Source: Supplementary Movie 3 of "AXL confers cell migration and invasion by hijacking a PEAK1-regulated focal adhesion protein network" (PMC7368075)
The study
The authors work with human triple-negative breast cancer cells and ask what signalling by the receptor tyrosine kinase AXL, switched on by its ligand GAS6, does to focal adhesions (the sites where a cell attaches to its substrate), and which proteins are involved. One protein they test is the pseudo-kinase PEAK1.

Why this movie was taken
It compares cells with and without PEAK1 knockdown, each with and without GAS6. MDA-MB-231 cells on fibronectin-coated glass express GFP-paxillin (green, focal adhesion marker) and Lifeact-RFP (red, F-actin). All were serum-starved. Four panels: top left, control siRNA without GAS6; top right, control siRNA with GAS6; bottom left, PEAK1 siRNA without GAS6; bottom right, PEAK1 siRNA with GAS6. Live spinning disk confocal imaging, one frame per minute; the printed clock runs from 0 to 30 min. Scale bar 20 µm.

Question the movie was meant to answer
How do the paxillin-marked focal adhesions behave over 30 min in each of the four conditions, and does the response to GAS6 depend on PEAK1?

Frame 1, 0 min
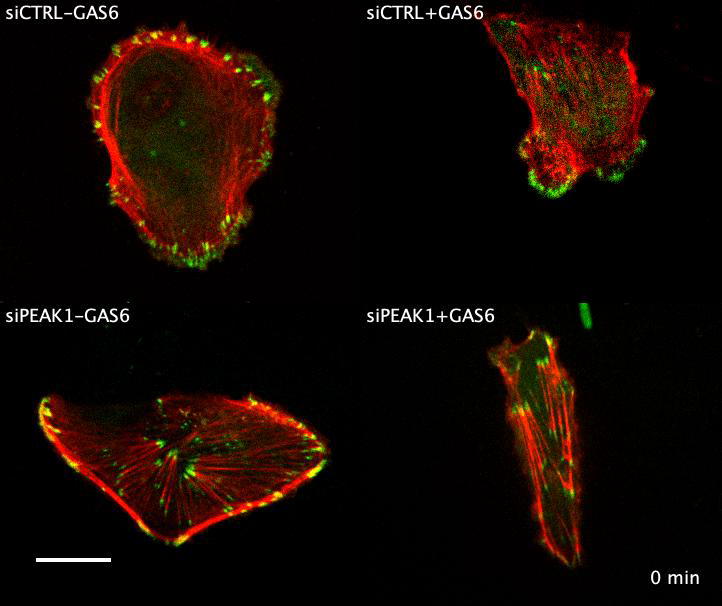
Each of these breast cancer cells grips fibronectin through integrins, whose cytoplasmic tails gather paxillin and other adaptors into focal adhesions and couple them to actin. Actomyosin tension normally matures small adhesions at the edge into larger ones, while turnover releases them so the cell can move. GAS6 activates AXL, and the experiment asks whether that signal changes adhesion assembly and turnover, and whether the scaffolding pseudo-kinase PEAK1 is needed to pass it on.

The starved control cell is well spread and anchored all round: discrete paxillin plaques stud its margin, just outside a thick circumferential actin bundle. The GAS6-treated control cell is already polarised, with paxillin crowded along the rims of rounded lobes at one end, probably young adhesions under protruding membrane, and only faint, scattered patches beneath its body. Both PEAK1-depleted cells look strongly tethered. Without GAS6, stress fibres radiate from central adhesions and heavy actin bundles line the edges; with GAS6, a narrow cell carries straight stress fibres that end in elongated paxillin plaques, suggesting high tension.

The control lobes fit a GAS6 response that PEAK1 loss blunts, but with one cell per condition, initial shape differences could be individual variation. This frame cannot show turnover, nor how long before it GAS6 was added.

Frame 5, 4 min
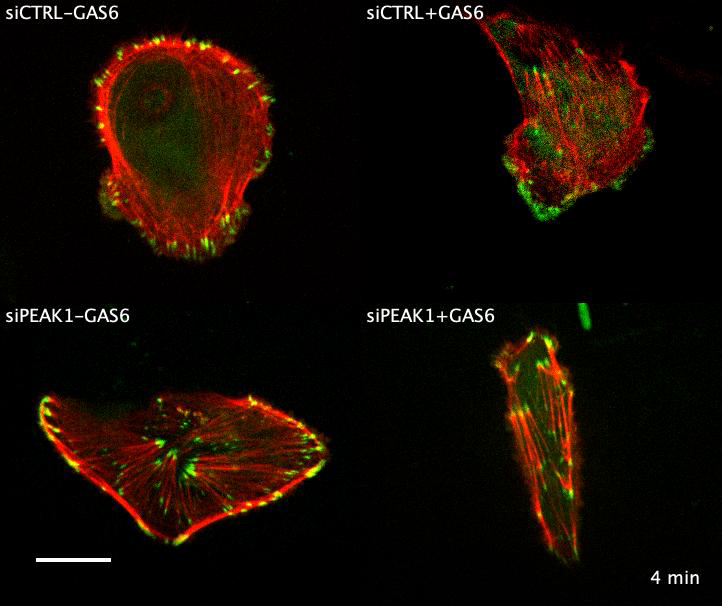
The GAS6-treated control cell is rapidly remodelling adhesions as it advances. Its main lobe pushes out about 6 µm in 4 min, widens, and joins the body along a broader front, while the paxillin rim travels with the edge. Paxillin fixed in old plaques would be left behind, so adhesions are probably forming at the front and dissolving behind it, supporting the young-adhesion reading. The second lobe's paxillin thins, so assembly is not uniform. The trailing margin meanwhile draws in by up to about 5 µm, so the cell gives up ground behind as it gains it in front. A few actin bundles with paxillin at their ends become clearer in the body, so some tension-bearing adhesions remain.

The starved control cell is not static: it pulls back thin marginal membrane and extends a small paxillin-bearing lobe at one flank. About two thirds of its adhesions can still be followed after 4 min, against under half in the GAS6-treated control. Both PEAK1-depleted cells keep nearly the same stress fibres and hold on to about 80-90% of their adhesions, GAS6 or not. This fits PEAK1 being needed for GAS6-driven turnover, but the slow turnover without GAS6 suggests PEAK1 loss may also slow basal turnover.

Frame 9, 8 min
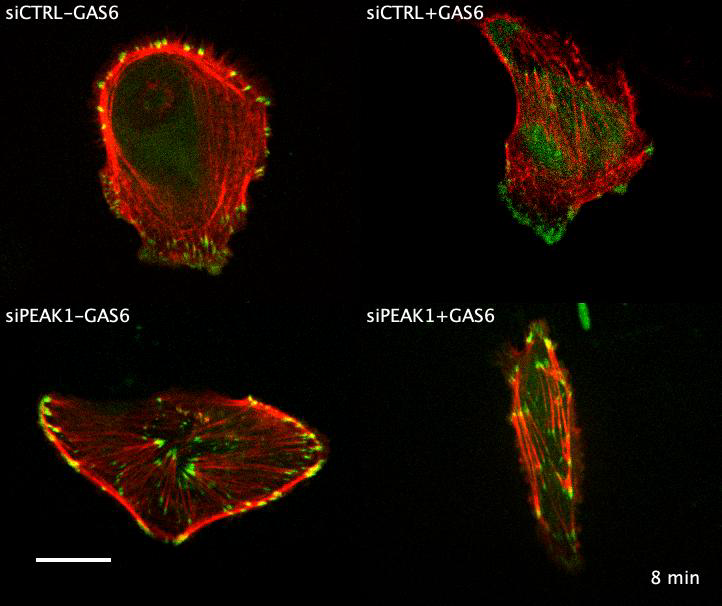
The GAS6-treated control cell keeps advancing while renewing its grip. Its main lobe extends another 6 µm or so and tapers to a tip, and paxillin again travels with the edge instead of remaining as plaques behind it. Paxillin also thins along parts of the rim and shrinks to small patches on the second lobe, so these contacts probably dissolve before tension can mature them. The trailing margin withdraws by up to 4-5 µm and breaks into actin-rich, paxillin-poor fragments, probably retraction fibres or ruffles left as the rear releases.

The starved control cell now protrudes too, so protrusion itself does not require added GAS6. It pushes out about 3 µm at one end as the neighbouring flanks draw in, but here elongated plaques stay behind the new, faintly paxillin-bearing membrane. The clearer contrast is therefore in plaque persistence.

The PEAK1-depleted cell without GAS6 barely changes. With GAS6, the knockdown cell withdraws the paxillin-flecked lobe at one corner and extends a small tip beside it. Its other pole loses actin bundling and puts out faint membrane, and a thin, paxillin-poor sheet starts to spread from one flank. Its large mid-body plaques nevertheless persist. PEAK1 loss therefore does not block edge motility outright, but fits slower adhesion disassembly.

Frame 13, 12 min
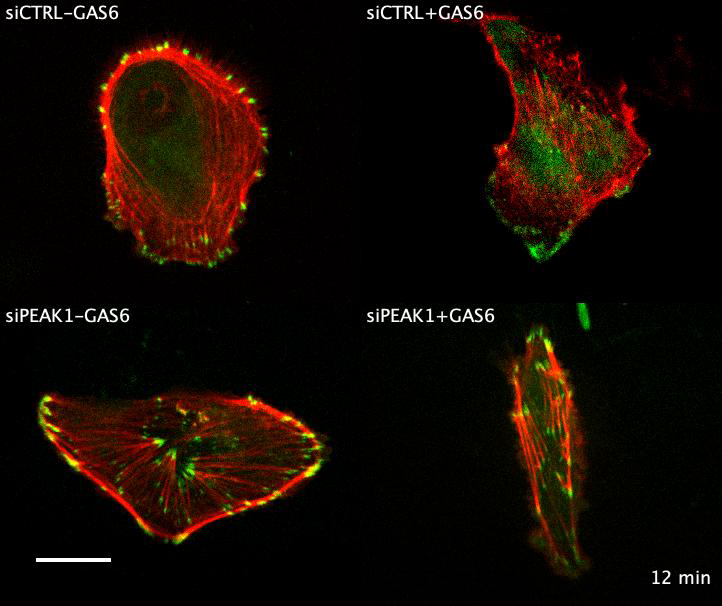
The GAS6-treated control cell keeps moving its grip forward with the membrane. Its lobe tip gains about another 5 µm and the adjacent flank spreads about 3 µm, with the paxillin rim moving along too. Paxillin breaks into thin patches along that flank but stays dense at the tip and extends up the opposite side. Assembly therefore seems concentrated near the tip, with contacts elsewhere probably dissolving before they mature. Only about 15% of the adhesions present at the start can still be followed. Actin also gathers into a small knob where lobe meets body, probably a local ruffle or contraction.

The starved control cell's protrusion stalls and draws back about 2 µm. Discrete paxillin spots now line its edge, while several elongated plaques remain behind it. It can thus build new adhesions without added GAS6, and it clears them too: about 40% of its starting adhesions remain traceable, so its turnover is slower than with GAS6 but far from absent.

The PEAK1-depleted cell without GAS6 keeps its outline and about 80% of its adhesions, while paxillin puncta gather beside its central plaques. With GAS6, the knockdown cell's earlier tip pulls back slightly while its other pole spreads a small lobe and regains actin bundles. About two thirds of its adhesions persist, including the mid-body plaques, so edge activity does not bring general adhesion clearance.

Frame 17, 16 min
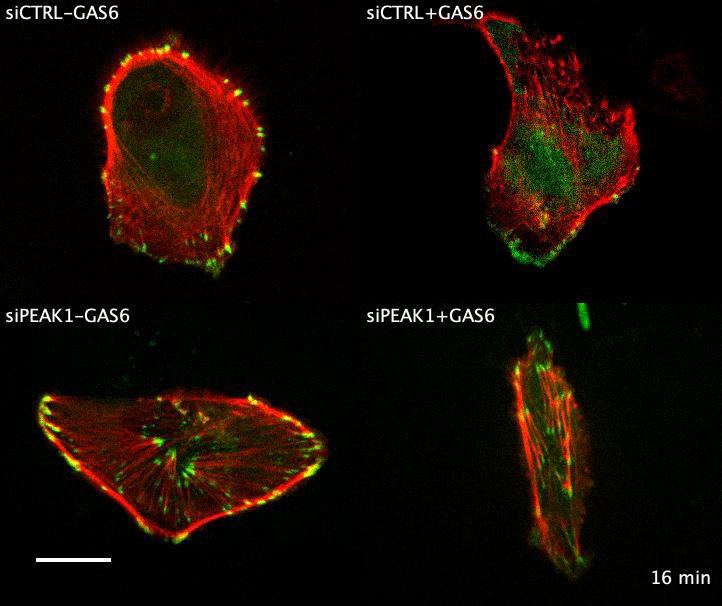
The GAS6-treated control cell shifts from extending its tip to broadening it and drawing in its rear. The front gains only 1-2 µm as its point blunts, with paxillin still concentrated along its rim. The side lobe's corner retracts about 3 µm, and the trailing margin, already frayed, recedes several micrometres further and leaves more actin-rich fragments with little paxillin, probably retraction fibres or ruffles around weakly held contacts. The plaques at the rear ends of its body's actin bundles fade. A mixed paxillin-actin patch appears behind the front, perhaps contacts coming under tension.

The starved control cell fills out one front corner and pushes a small protrusion from the other, and a small bud emerges at its opposite end at 16 min. Several elongated plaques behind this front fade while others persist, so clearance without added GAS6 is selective.

The PEAK1-depleted cell without GAS6 keeps its outline, though paxillin puncta continue to gather beside its central plaques. With GAS6, the knockdown cell loses actin from one pole after 14 min, and a large plaque there shrinks to small paxillin spots, perhaps from lost tension. A thin membrane sheet has spread about 5 µm from one flank since the start, with little paxillin. Its mid-body plaques largely persist, so PEAK1 depletion does not abolish disassembly or spreading.

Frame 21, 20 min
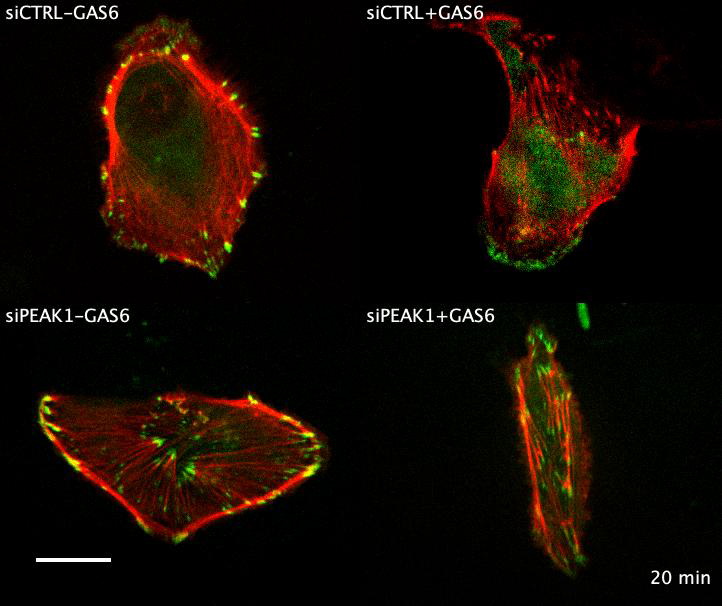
The GAS6-treated control cell now spreads its front sideways while pulling in its side and rear. The tip advances only about 1 µm, but its blunt point becomes a rounded crescent lined with small paxillin puncta that do not enlarge into plaques, so adhesion renewal apparently continues without fast advance. The side lobe draws in a few micrometres and its corner sharpens into an actin-rich spike, while actin streaks in the trailing region align along the cell, probably under contractile tension against remaining attachments. A small paxillin spot also forms at the rear end of one body actin bundle, so new contacts are not confined to the front.

The starved control cell enlarges its small bud into a broad lamella that pushes about 4 µm further past its circumferential actin bundle, mostly between 16 and 18 min. Paxillin is faint and mottled in the new membrane. Some plaques along the old margin fade while others stay bright, again showing selective basal turnover.

The PEAK1-depleted cell without GAS6 keeps its outline and its peripheral plaques. With GAS6, the knockdown cell enlarges one tip by about 2 µm, and the paxillin it lost there by 16 min returns as brighter plaques and new puncta. It narrows at the other pole, while most mid-body plaques persist. PEAK1 loss thus still allows local adhesion assembly.

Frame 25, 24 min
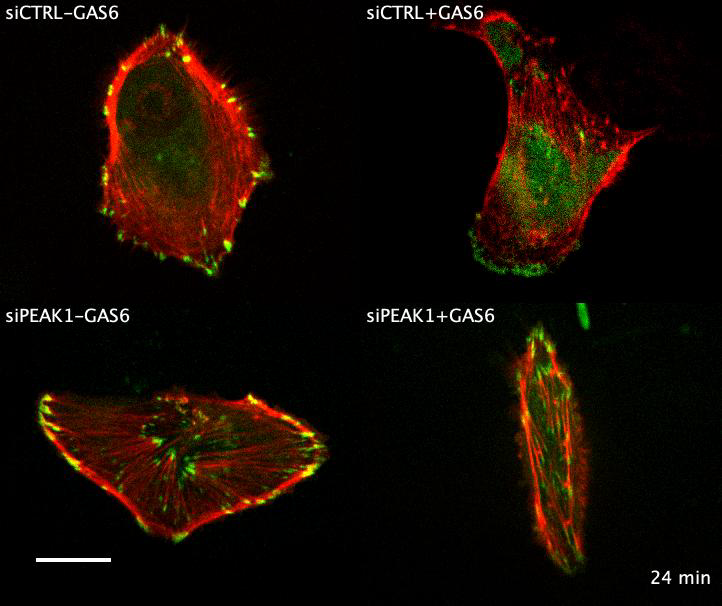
Tension is probably now maturing young adhesions in two of the cells but not at the front of the GAS6-treated control. The starved control cell's broad lamella narrows to a peak, its mottled paxillin gives way to discrete bright plaques at the new margin, and actin bundles extend into it. In the PEAK1-depleted cell with GAS6, the rounded tip likewise tightens to a point: puncta elongate and brighten as actin bundles reach them. Some of its mid-body plaques dim while others persist.

The GAS6-treated control cell instead veers, spreading one side of its front by about 3 µm and advancing its leading rim 1-2 µm. Paxillin follows as a thin band of small puncta and fades from the opposite corner, so these contacts probably still turn over before stress fibres can engage them. It can still mature an adhesion elsewhere: the paxillin spot at the rear end of one body actin bundle elongates into a short plaque. Its side lobe collapses into a straight, actin-rich flank and a long spike, probably a retraction fibre pinned at its end.

The PEAK1-depleted cell without GAS6 stays fixed in outline. PEAK1 may therefore help GAS6 limit adhesion maturation at the front, though single cells cannot establish this.

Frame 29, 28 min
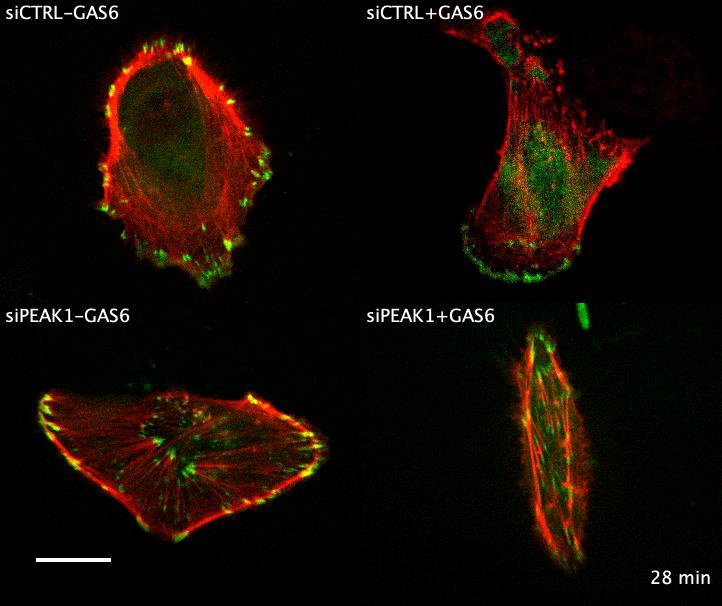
The GAS6-treated control cell keeps renewing its grip while moving slowly. Its front gains about 2 µm and spreads toward one side, and paxillin moves with the rim as small puncta, spreading further up the opposite corner. The short plaque in the rear of its body dissolves between 26 and 28 min, some 8-10 min after it first appeared, so even an adhesion that matures on an actin bundle is short-lived. A short row of paxillin spots appears on actin well behind the rim by 28 min, perhaps contacts forming where a contractile arc presses; so not all adhesion assembly is confined to the edge. The side spike shortens about 3 µm and longitudinal actin bundles sharpen, suggesting contraction is drawing the flank in.

The starved control cell shifts along its axis: it pushes out 3-4 µm at the end opposite its earlier lamella, whose peak withdraws about 3 µm and flattens. New plaques line both margins, but an old bright plaque persists behind the advancing end, so basal turnover remains selective.

With GAS6, the PEAK1-depleted cell's paxillin puncta draw back about 2 µm from its tip and dim, while the plaques joined to actin bundles on either side of the tip stay bright; load may help keep them. Mid-body plaques persist. Without GAS6, the knockdown cell remains largely fixed. The contrast still fits PEAK1-dependent turnover, without proving it.

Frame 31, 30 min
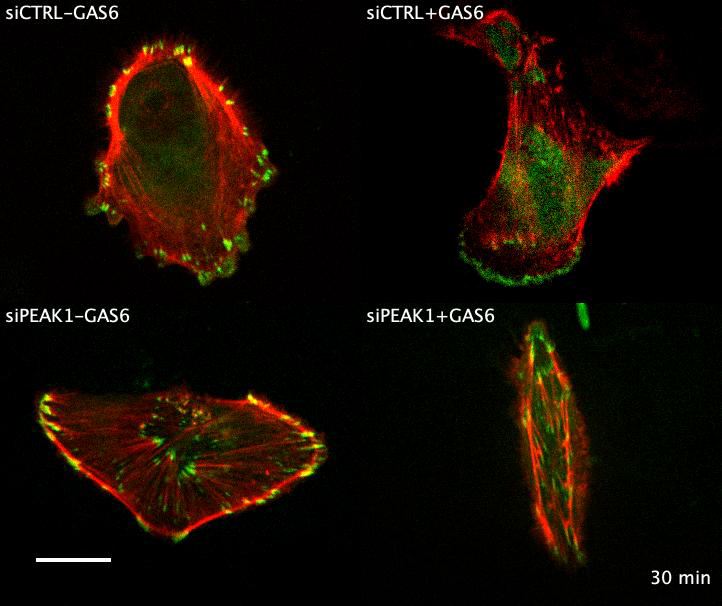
The GAS6-treated control cell keeps its adhesions young at a slowly spreading front. The rim advances only about 1 µm and both corners widen slightly, yet paxillin moves with it as a thin, nearly continuous band rather than enlarging into plaques. The spots on actin behind the rim persist, so those contacts probably bear some load.

The starved control cell pushes a small paxillin-bearing lobe about 3 µm from one flank between 28 and 30 min, and rounded membrane bulges appear beside its advancing end, while the old bright plaque stays put. Without GAS6, protrusion and plaque retention thus coexist.

With GAS6, the PEAK1-depleted cell re-extends faint membrane at its tip by 1-2 µm, but most mid-body plaques and stress fibres persist. Without GAS6, it remains essentially fixed.

Over 30 min, adhesion renewal is fastest when GAS6 and PEAK1 are both present: almost none of that cell's starting adhesions can be followed to the end. The starved control keeps about 15%, and the PEAK1-depleted cells about 55-60% without GAS6 and 40-45% with it. This is consistent with PEAK1 relaying AXL signalling to adhesion turnover, but the starved control's steady renewal suggests PEAK1 loss slows basal turnover too. Single cells with different starting shapes cannot separate these.

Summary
MDA-MB-231 cells grip fibronectin through integrin adhesions containing paxillin. Actomyosin tension enlarges these into plaques, and turnover releases them. The GAS6-treated control cell advanced its front by about 23 µm: roughly 12 µm by 8 min, 6 µm more by 16 min and 5 µm more by 30 min. As speed fell, two lobes gave way to one broad front. Its paxillin rim travelled with the edge as small puncta, so adhesions probably formed and dissolved there continually. One plaque in its body formed, lengthened and dissolved within about 10 min. Its trailing flank retracted throughout, leaving actin-rich fragments, but its rear tip stayed anchored.

The starved control cell protruded locally, notably at 16-20 and 24-30 min. It lost most of its starting adhesions gradually, kept a few and built new ones at its margin by 24 min. The PEAK1-depleted cell without GAS6 kept nearly the same outline, stress fibres and plaques throughout. With GAS6, the knockdown cell withdrew a corner lobe by 8 min, spread a thin, paxillin-poor sheet about 5 µm from one flank by 16 min, and remodelled adhesions at its poles, but most mid-body plaques and stress fibres persisted.

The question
Partly. Of the adhesions present at 0 min, about 15% could be followed to 12 min in the GAS6-treated control, 40% in the starved control, 80% after PEAK1 knockdown without GAS6 and 60-70% after knockdown with GAS6. Renewal is therefore fastest with both GAS6 and PEAK1, intermediate in the starved control and slow in both knockdown cells. A second pair of cells from the same study also lost adhesions faster with GAS6 than when starved. Other work links PEAK1, phosphorylated by Src, to the p130Cas-Crk-paxillin pathway that regulates adhesion dynamics [PMC10279719]. This fits the GAS6 response depending on PEAK1. However, PEAK1 loss probably slows basal turnover as well, there is one cell per condition in this movie, shapes and adhesions already differ at 0 min, and there is no pre-GAS6 baseline or rescue. Crowded puncta at the moving rim are hard to follow, so these figures are approximate.

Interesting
First, the GAS6-treated control cell stretches because its rear tip stays put while its front advances. By 24-30 min that tip is a rounded bulb on a narrow neck, with a thin actin-rich process reaching away from the body. GAS6 may speed front turnover more than rear release. The elongation is clear, the cause uncertain. Longer movies with adhesion tracking and rear-localised laser cutting would test it.

Second, diffuse paxillin gathers in that cell's body from about 2-4 min and strengthens until about 12 min. It could be a cytoplasmic pool released from adhesions, but a thickening cell or focus shift could look the same, so confidence is low. Z-stacks or TIRF with a soluble volume marker, plus FRAP of adhesions, would separate these.

Third, the PEAK1-depleted cell without GAS6 gathers puncta near its central adhesions, some with paxillin and actin together. A few are present at 0 min and they build up over the first 16-18 min, although its outline is fixed. These could be invadopodia-like structures or vesicles holding adhesion proteins. Their appearance is fairly clear, their identity is not. Staining for cortactin, TKS5 and endosomal markers, with a fluorescent-matrix degradation assay, would distinguish them.

